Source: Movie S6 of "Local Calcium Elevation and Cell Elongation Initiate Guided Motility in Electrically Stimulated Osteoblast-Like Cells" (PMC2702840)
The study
The authors expose two osteoblast-like cell types, primary rat calvarial osteoblasts and human SaOS-2 osteosarcoma cells, to direct current electric fields and examine their shape, movement, cytoskeleton and intracellular calcium.

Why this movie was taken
It is part of a set looking at the early response of living cells to the field; a companion movie covers the calvarial cells. This one shows SaOS-2 cells in a single-panel, label-free differential interference contrast (DIC) time-lapse on an inverted microscope, so grey levels show relief and not a marker. The printed + (top) and − (bottom) mark the anode and cathode sides. The field was switched on for 5 min and off for 1 min during the recording; the word "off" is printed in the last frame. The field strength for this movie is not stated (10 V/cm in the related figure; 1 to 14 V/cm used overall). The frame interval is not stated, and the small printed clock and scale bar values are not readable here.

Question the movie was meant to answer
Do the shape and position of the cells change when the field is switched on or off, and if so, how soon and in what direction relative to the electrodes?

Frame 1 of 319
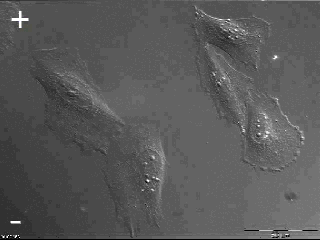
These SaOS-2 osteosarcoma cells are adherent, crawling cells. Each normally pushes out a thin lamella by actin polymerisation, anchors it through integrin adhesions, and pulls its body and rear along by actomyosin contraction. Without a directional cue, these activities need not favour any one side. A direct current field along the anode–cathode axis supplies such a cue: in other cell types it shifts membrane potential oppositely on the two facing sides, can redistribute charged surface proteins, and can alter local calcium entry, biasing where the edge protrudes or retracts. The experiment asks whether that bias appears here, how soon, and toward which electrode.

At the start the cells are well spread and share no obvious polarity. The lowest cell of the right-hand trio has a broad, rounded lamella with a beaded rim, probably small ruffles, facing partly cathodeward, while its neighbours are angular or drawn out obliquely. In the left-hand pair, one cell lies diagonally and the other has narrow tails reaching toward the cathode, perhaps retraction fibres. Refractile granules, probably vesicles or lipid droplets, cluster around the thicker cell centres. Cell contacts may constrain some edges. One frame cannot show which edges are advancing, nor whether the field is already on.

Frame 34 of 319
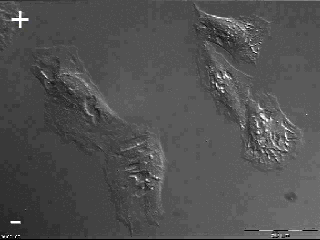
The SaOS-2 cells are reorganising internally and at their surfaces before they move: coarse ridges build up across them while their outlines stay nearly fixed. In the lowest right-hand cell, short ridges first appear behind the cathode-facing rim, then spread anodeward past the granule cluster until they cover most of the cell, as its beaded rim flattens and fades. The other cells follow later and less fully. The lower left-hand cell forms ridges lying roughly across the field axis, but its upper neighbour folds first near its anode-side corner, so the starting side is not uniformly cathodal.

Actomyosin contraction, perhaps driven by calcium entry, could buckle the membrane and cortex while adhesions hold the margins. Dorsal ruffling or swollen internal compartments could look similar in DIC; the staggered spread argues against a simple focus shift. The early onset would fit a field response, but no switch-on mark confirms it. No cell has clearly migrated toward either electrode.

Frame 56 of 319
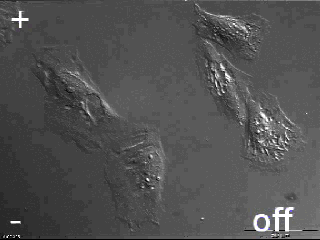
The SaOS-2 cells now fall out of step: some are smoothing their folds while others are still building them. The lower left-hand cell loses some of the coarse ridges around its granules, leaving rounded vesicles, and its cathode-side tails shorten slightly. The uppermost right-hand cell's corner folds soften. The upper left-hand cell's anode-side folds weaken while a curved fold nearer its centre deepens. The middle right-hand cell gains longer, bolder ridges around its centre, and the lowest keeps its dense network.

The "off" mark suggests the earlier folding arose under the field, although switch-on was never marked. It has been printed for ten frames, but each recorded image is held for about five, so only two new images have followed it, and neither brings an abrupt change. The label may therefore not mark the exact moment, and some smoothing had started before it. That fits a slow cortical response, perhaps calcium-triggered contraction that runs on each cell's own schedule, but folds that depend on the field are not excluded. Adhesions apparently still anchor the margins: no cell body has moved clearly toward either electrode.

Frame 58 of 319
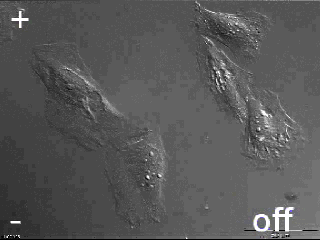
With the field off, the SaOS-2 cells relax almost together, flattening the folds built up earlier while their attached outlines hold. The lowest right-hand cell, still densely ridged before, smooths across its centre and exposes rounded vesicles; its remaining ridges lie mostly near the cathode-facing and outer margins. Folding also began on the cathode side, so the region that responded first seems to recover last. The middle cell's ridges shorten but persist, and the upper left-hand cell's anode-side corner becomes a thin, smooth sheet.

Losing the stimulus probably lets calcium and actomyosin tension fall, so the cortex and membrane flatten; shrinking of swollen compartments remains possible. Vesicles stay sharp beside vanished ridges, arguing against defocus. This shared smoothing weakens my earlier emphasis on self-timed adaptation: the field probably helps sustain the folds, though some had faded before "off". Outlines and vesicles shift slightly anodeward together, more likely drift than migration.

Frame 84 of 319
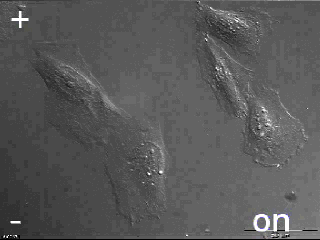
With the field off, the SaOS-2 cells complete their recovery, and the lowest right-hand cell rebuilds the lamella it had at the start. Its last ridges persist briefly, then collapse, leaving a thin, smooth sheet. A crisp rim returns along its cathode-facing and outer margins, becomes beaded and then gains a small bright ruffle. The rim re-forms close to the old faint margin, so the cell has restored its edge over ground it already held rather than crawled cathodeward.

Probably actomyosin tension falls and Rac/Arp2/3-driven actin assembly resumes at the edge; shrinkage of swollen compartments could also flatten the sheet. The middle cell's ridges break up into small granules, and both left-hand cells lose their coarse folds, so recovery is shared. This reversal strengthens the link between field and folding. The lowest right-hand cell flattens over about three recorded images, but the time between images is unknown, so its duration cannot be given. "On" is printed in the last frame over an image recorded before the label changed, so the smooth cells there say nothing about how long a new response takes.

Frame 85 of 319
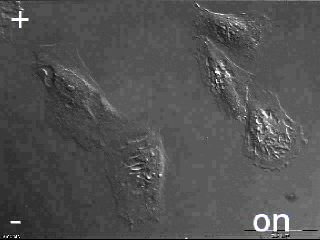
With the field back on, the SaOS-2 cells fold again, and largely where they folded before, so the response is repeatable and local. The lower left-hand cell raises ridges across the field axis, its upper neighbour forms a large curved fold at its anode-side corner, and the lowest right-hand cell covers its centre with coarse ridges while the bright ruffle on its cathode-facing rim disappears. The middle cell also thickens around its granules.

Returning to the same sites suggests that each cell's own architecture, such as adhesion layout and cortical stiffness, helps decide where it buckles. Renewed calcium entry and actomyosin tension probably drive this, though compartment swelling remains possible.

Each recorded image is held for about five frames, so these consecutive frames are two separate recordings. The lowest right-hand cell now reaches near-full folding within one image, where the first exposure took about four. Either cells that have folded before respond faster or more time passed between these images; the delay in seconds cannot be read. Cells and specks on the substrate shift cathodeward together, which is drift. Margins stay anchored, without directed migration.

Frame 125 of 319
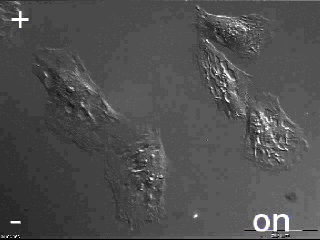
Under the continuing field, the SaOS-2 cells keep their folds and redistribute them. The middle right-hand cell is still extending its folds: ridges spread from its centre toward both ends and lengthen along its oblique long axis, leaving part of its cathode-side end smooth. In the lower left-hand cell the ridges still lie mostly across the field axis, so cell shape and stress-fibre layout probably steer folding more than field direction does. The lowest right-hand cell keeps its network, rearranged into fewer, longer ridges, and its cathode-facing rim fades.

The upper left-hand cell's curved anode-side fold weakens as pits and ridges build up nearer its centre, and its lower neighbour exchanges some central ridges for new granular relief toward its cathode side. Neither cell becomes smoother overall, so contraction probably moves between sites while the field lasts. This gives no sign of general adaptation: a cell that was extruding its calcium and quieting its myosin should flatten as a whole. Swelling of compartments could still shape the rounded folds in the middle cell. Margins stay nearly in place, with no directed migration.

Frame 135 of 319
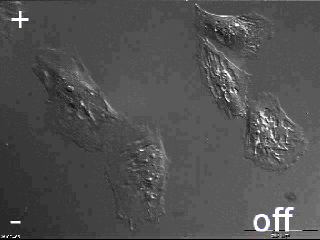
The SaOS-2 cells hold most of their folds through this stretch of field, then begin to soften around switch-off. In the lower left-hand cell, the ridges across the field axis break into rounded granules, and the middle right-hand cell's central folds shorten into beads. The lowest right-hand cell keeps much of its network, but its cathode-facing and outer rim sharpens and becomes beaded again, so its edge starts recovering before its centre flattens.

Cortical tension is probably falling while actin assembly resumes at the margin; shrinking compartments remain possible. The softening is slight and arrives with the last recorded image, over which "off" is printed two frames later. The label changes while an image is still being held, so it cannot separate smoothing before switch-off from smoothing after it, and I would put less weight on pre-"off" smoothing as evidence for adaptation. A small focus change could sharpen rims and vesicles, but would not easily explain lost ridges beside persisting ones. No cell has clearly migrated toward either electrode.

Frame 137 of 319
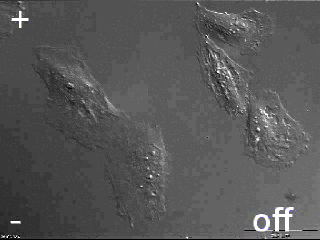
With the field off for a second time, the SaOS-2 cells flatten together again, so the relaxation is as repeatable as the folding. Within two frames the lowest right-hand cell loses its bold central ridges, exposing rounded vesicles on the side facing its neighbour; fainter ridges remain toward its outer and cathode-facing margins, the region that also recovered late in the first cycle. The lower left-hand cell keeps only a few compact vesicles in a smooth sheet. The middle cell again lags, its thick folds thinning into finer ridges and beads along its long axis, perhaps because its narrow, taller body stores more cortical tension.

Falling calcium and myosin activity probably let the cortex flatten, though shrinking compartments could contribute. Drops in relief after both switch-offs favour field-sustained folding, with adaptation only a partial influence. Cells and background specks shift slightly anodeward together, so this is displacement of the whole preparation rather than migration.

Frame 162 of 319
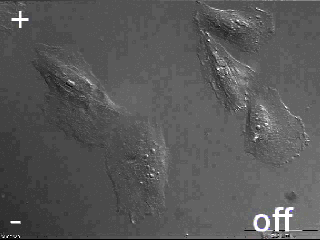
With the field still off, the SaOS-2 cells finish flattening and then rebuild their edges, in the same order as in the first recovery. The lowest right-hand cell loses its remaining central and outer ridges in the first half of this interval, over about two recorded images, leaving a smooth sheet beside a compact vesicle-rich centre. The time between images is unknown, so this is an order of events and not a duration. Its rim then thickens and becomes beaded, now most strongly along the outer and anode-facing margin. Edge recovery is therefore not consistently cathodal.

The middle cell lags again: its coarse folds give way to finer ridges, some fanning into the flank facing away from the left-hand pair, where its corner sharpens. The uppermost cell regains a crisp far margin, while the upper left-hand cell keeps fine lines along its long axis, probably stress fibres.

Falling cortical tension probably permits renewed actin assembly at the edges, though compartments may also shrink. No cell has clearly migrated.

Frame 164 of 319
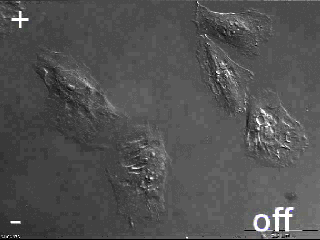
The SaOS-2 cells fold for a third time, at sites they used before, so the recovered cells remain fully responsive. The lowest right-hand cell raises coarse ridges through its smooth sheet, and its beaded outer rim fades. The lower left-hand cell again forms ridges across the field axis, and its upper neighbour raises a small fold at its anode-side corner and curved ridges nearer its centre. The middle cell changes less, with bolder relief along its long axis.

"Off" is still printed, but the cells and the specks on the substrate jump cathodeward together with the folding, just as at the second switch-on, so the field has very probably returned and the label lags. The folding is again nearly complete in the lowest cell within one recorded image, so it starts sooner than the recording can resolve.

Renewed calcium entry and cortical contraction probably drive the ridges. However, a ring-edged, rounded structure among the lowest right-hand cell's vesicles gives compartment swelling more weight than before. The shared shift is drift of the whole preparation, with no directed migration.

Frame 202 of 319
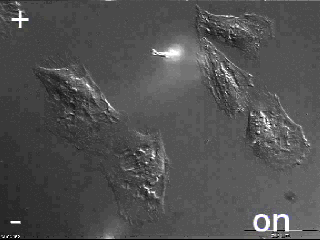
Under the restored field, the SaOS-2 cells begin to lose ground at their edges, and not on one side only. The upper left-hand cell draws its anode-facing edge in slowly, then faster near the end, leaving a crisp concave border with fine strands beyond it, probably retraction fibres still attached to the substrate. Its lower neighbour's anode-side border also recedes and sharpens slightly. In the lowest right-hand cell it is instead the flank facing the left-hand pair and the cathode that draws in and becomes scalloped, and the middle cell's cathode-side tip retreats a little. These movements exceed the small common cathodeward drift or run against it, and no margin shows a matching advance, so this is retraction rather than migration.

Sustained actomyosin tension, perhaps with calcium-driven adhesion release, could peel these edges away; weak local adhesion may decide which side yields first. "On" is now printed, supporting label lag in my last note. Folding continues: the middle cell keeps long oblique ridges, the lower left-hand cell's ridges shorten into clumps, and the lowest right-hand cell's vesicle region becomes beaded. A rounded compartment appears in the upper left-hand cell and disappears, so swelling may contribute.

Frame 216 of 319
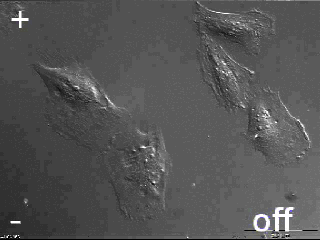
With the field off for a third time, the SaOS-2 cells relax their folds but do not regain the ground lost on their anode-facing side, so folding and retraction recover at different rates. The upper left-hand cell loses its ridges and small rounded outlines, leaving a thin sheet toward the cathode and a thicker body along its still-concave anode-side edge, where fine strands persist. Cortical tension can probably fall quickly, whereas re-extending a detached edge needs new actin assembly and adhesions; shrinking compartments may also contribute.

Folds survive to the first "off" frames and flatten mostly afterward, without the clear pre-"off" smoothing of earlier cycles, which further favours folding sustained by the field over adaptation. The lowest right-hand cell smooths beside its vesicles as its outer rim sharpens. The middle cell's ridges soften, and its forked flank tightens into one taut border. The lower left-hand cell now lags, keeping central granules and short ridges. No cell clearly migrates.

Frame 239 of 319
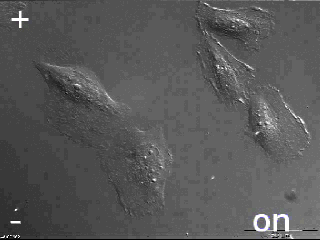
The SaOS-2 cells complete their third recovery, with cortical relaxation followed by renewed edge activity. The lagging lower left-hand cell keeps its central ridges for the first few frames, then loses them quickly, leaving rounded vesicles in a nearly smooth sheet. Its delay was therefore one of timing, not a failure to relax.

The upper left-hand cell's taut, concave anode-side border softens and fills out into a fuller contour, while the strands beyond it become fainter but do not clearly refill with lamella. Falling line tension along that edge probably lets the thick body relax outward. This slightly qualifies my last note: the border's shape partly recovers, although the lost sheet does not clearly return.

The right-hand trio gain thicker, more beaded rims, especially along the lowest cell's outer margin and the middle cell's free flank, probably actin-driven ruffling. "On" has returned, but over an image recorded before the label changed, as at the first switch-on label, so the absence of refolding there is not a measured delay. A shared anodeward shift of cells and substrate specks is drift, not migration.

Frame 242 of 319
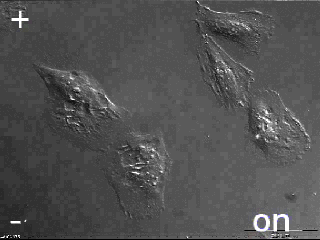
With the field restored, the SaOS-2 cells fold for a fourth time, but the upper left-hand cell now folds in a different place. Its anode-side corner, the site of earlier folds, lost its lamella in the third cycle. This time bold ridges, some angular and nearly closed, cross its centre and part of the thin cathode-side sheet. This qualifies my earlier emphasis on fixed sites: folding probably follows the cell's current shape and adhesions, which earlier stimulation can alter.

The lower left-hand cell again raises ridges across the field axis, and the lowest right-hand cell thickens around its vesicles while its outer rim thins. The rims of the two upper right-hand cells also weaken, with less new folding. Renewed cortical contraction probably suppresses ruffling as it buckles the surface, though the nearly closed outlines could be swollen compartments.

The whole change arrives with one new recorded image, as in the previous two exposures, so folding starts within one image interval, whose length in seconds is unknown. Outlines largely hold, and a shared cathodeward shift of cells and substrate specks is drift.

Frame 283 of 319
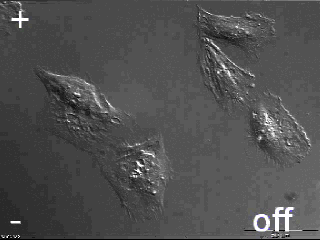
Through this fourth field exposure, the SaOS-2 cells reorganise their folds into two forms: long ridges near tense edges, and short or ring-like relief around the vesicles. The upper left-hand cell quickly raises a long fold beside its anode-side border and keeps it, while the angular ridges in its cathode-side sheet break into small loops; a closed ring appears late near its tip. Its lower neighbour builds straight ridges just inside its anode-facing margin as its central ridges shorten into clumps, one briefly ring-shaped. The middle cell's folds lengthen along its oblique axis.

Sustained actomyosin tension, perhaps along stress fibres, probably makes the long ridges. The rings fit swollen compartments better, so both processes may operate together. Folds persist through the whole exposure, arguing against full adaptation.

The right-hand cells meanwhile retreat on their cathode-facing sides. The middle cell's cathode-side end pulls back by about a tenth of its length and trails fine strands toward its neighbour. The lowest cell's cathode-facing margin and the flank toward the left-hand pair fray into spikes as the edge behind them recedes, which makes retraction fibres more likely than filopodia. The upper left-hand cell's anode-side border hardly recedes further, so that earlier loss was not repeated with every exposure.

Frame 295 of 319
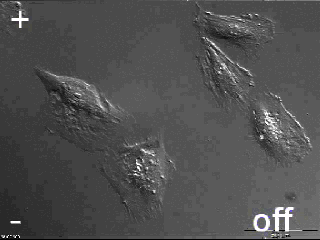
The SaOS-2 cells begin to relax for a fourth time, slightly and late in this interval, with their small rounded compartments among the first structures to change. The upper left-hand cell's closed ring collapses, and the loops in its cathode-side sheet thin without disappearing, while the long fold beside its anode-side border softens but persists. The lowest right-hand cell's relief scarcely changes, and its lower left-hand counterpart's central clumps start to break into granules beneath a straight anode-side ridge that remains. If the rings were swollen compartments, swelling may reverse with cortical tension once the field stops.

Edges restart early, before the centres are smooth: small ruffles appear on the lower left-hand cell's outer flank, the upper left-hand cell's cathode-side corner and the margin beside the uppermost cell's anode-side tip. Renewed actin assembly thus shows no electrode preference, and no cell migrates.

"Off" flickered back to "on" before settling, and the folds stayed unchanged through both labels, softening only in the last recorded image. The label therefore does not fix the moment at which the field stopped.

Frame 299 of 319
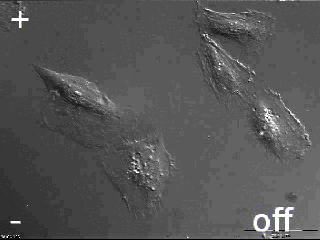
The SaOS-2 cells abruptly lose most of their remaining folds in the one new image of this interval, and the slowest fold now gives way. The upper left-hand cell loses the long fold beside its anode-side border, which smooths into a fuller contour, and the loops in its cathode-side sheet sink to fine grain, leaving it thin with a fine rim. That border therefore relaxes as in the third recovery, again without clearly regaining its lost lamella. Its lower neighbour's straight anode-side ridge breaks into beads, and its clumps resolve into a tight group of vesicles that keeps its centre in relief.

The middle cell, usually the laggard, exchanges coarse ridges for fine lines along its long axis, probably stress fibres no longer hidden by folds. The lowest right-hand cell's sheet also clears, while its outer rim stays beaded and gains a small ruffle at its cathode-side end. Falling myosin tension probably flattens the cortex while actin assembly continues at edges; shrinking compartments may contribute. Cells and a background speck shift anodeward together, so this is drift, not migration.

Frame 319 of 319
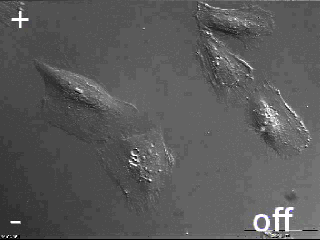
With the field off, the SaOS-2 cells pass from relaxing to rebuilding their edges. The upper left-hand cell's body becomes smoother, and late in the interval a thin, curved rim spreads from the cathode-side end of its anode-facing border. This is the clearest new lamella along the side that retracted, though only locally, so detached edge can probably be replaced by fresh actin assembly and adhesion. The middle cell's beaded flank consolidates into a continuous rim while its cathode-side end draws back further over fine strands, so this retreat does not stop with the field. The lower left-hand cell's outer flank gains layered ruffles.

Among the lower left-hand cell's vesicles, ring-edged compartments enlarge and sharpen, perhaps by fusion or fluid uptake. This corrects my suggestion that swelling simply reverses when the field stops: folding and swelling are probably separable.

Across four cycles, folding followed the field each time, while cell bodies barely moved beyond shared drift, again anodeward here. The slower, lasting change is retreat of cathode-facing ends in the right-hand cells. The movie shows neither sustained directed migration nor calcium or myosin activity, and the exact onset delay remains unresolved.

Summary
SaOS-2 cells couple an adhesive lamella to a contractile cortex, and the field repeatedly shifts that balance. Ridges appeared in the lowest right-hand cell by frame 7 and in all five by frame 34, before any field label. With the field off, the surface smoothed and beaded, ruffling rims returned (frames 58–84). Folding recurred at frames 85, 164 and 242, and folds collapsed at 58, 137, 216 and 299. The probable mechanism is calcium-triggered actomyosin contraction buckling the cortex and suppressing edge ruffling, but neither calcium nor myosin was imaged here.

Lasting changes accumulated more slowly. The upper left-hand cell lost its anode-side lamella by about frame 202 and largely did not regain it. Cathode-facing ends of the uppermost, middle and lower left-hand cells shortened, and the lowest right-hand cell lost much of the flank facing the cathode and the left-hand pair. The middle cell's end lost roughly a third of its starting length, receding in both field states.

The file repeats about 60 recorded images for about five frames each. Judged by the cells, each full "on" lasts about ten images and each full "off" five, not 5:1, so images cannot be converted to minutes with the stated timing.

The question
The movie answers partly. Shape clearly changes with the field: compare folded frames 85 and 242 with smooth frames 162 and 319. After the first exposure, which built up over several images, folding appears within one image of each apparent switch-on. Most smoothing spans two to five images after switch-off. The printed labels lead, lag or flicker by up to two images, and the delay in seconds is not readable.

Direction is weakly answered. First-cycle folding began cathodally in one cell but anodally in another. In the companion recording, the authors report calcium rising first on the cathode-facing side of SaOS-2 cells, which fits the first of these. Lasting retraction was anodal in one cell but mainly cathode-facing in the other four. SaOS-2 cells migrate toward the anode in longer exposures [PMC3042415], and withdrawal of cathode-facing ends could be an early step, but no anode-side advance accompanies it. Whole cells shift cathodeward by about a tenth of a cell length at each later switch-on and back at each switch-off, yet specks on the substrate shift equally, so the preparation moves. No sustained migration is seen, though the recording may be too short.

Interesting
1. Folding reverses in every cycle, while retracted edges mostly stay lost. Cortical tension may relax quickly while adhesion and lamella need rebuilding. I am confident of the difference, less of its cause. Image paxillin and F-actin through the cycles, with and without blebbistatin.

2. Ring-edged compartments enlarge in the lower left-hand cell after the last switch-off (frames 299–319), while folds flatten. They could be macropinosomes formed by membrane uptake, or vesicles swelling or fusing. I am fairly sure they enlarge, unsure what they are. Add fluorescent dextran, and test osmotic balance and macropinocytosis inhibitors.

3. The lower left-hand cell repeatedly folds across the field axis, whereas the middle cell folds along its own oblique axis. The upper left-hand cell's fold site moved after it retracted (frame 242). Cell architecture may therefore steer buckling; confidence is moderate, with few cells. Rotate or reverse the field on the same cells, use micropatterned shapes, and control for heating, which could also explain the movement of the preparation, with matched warming without current.

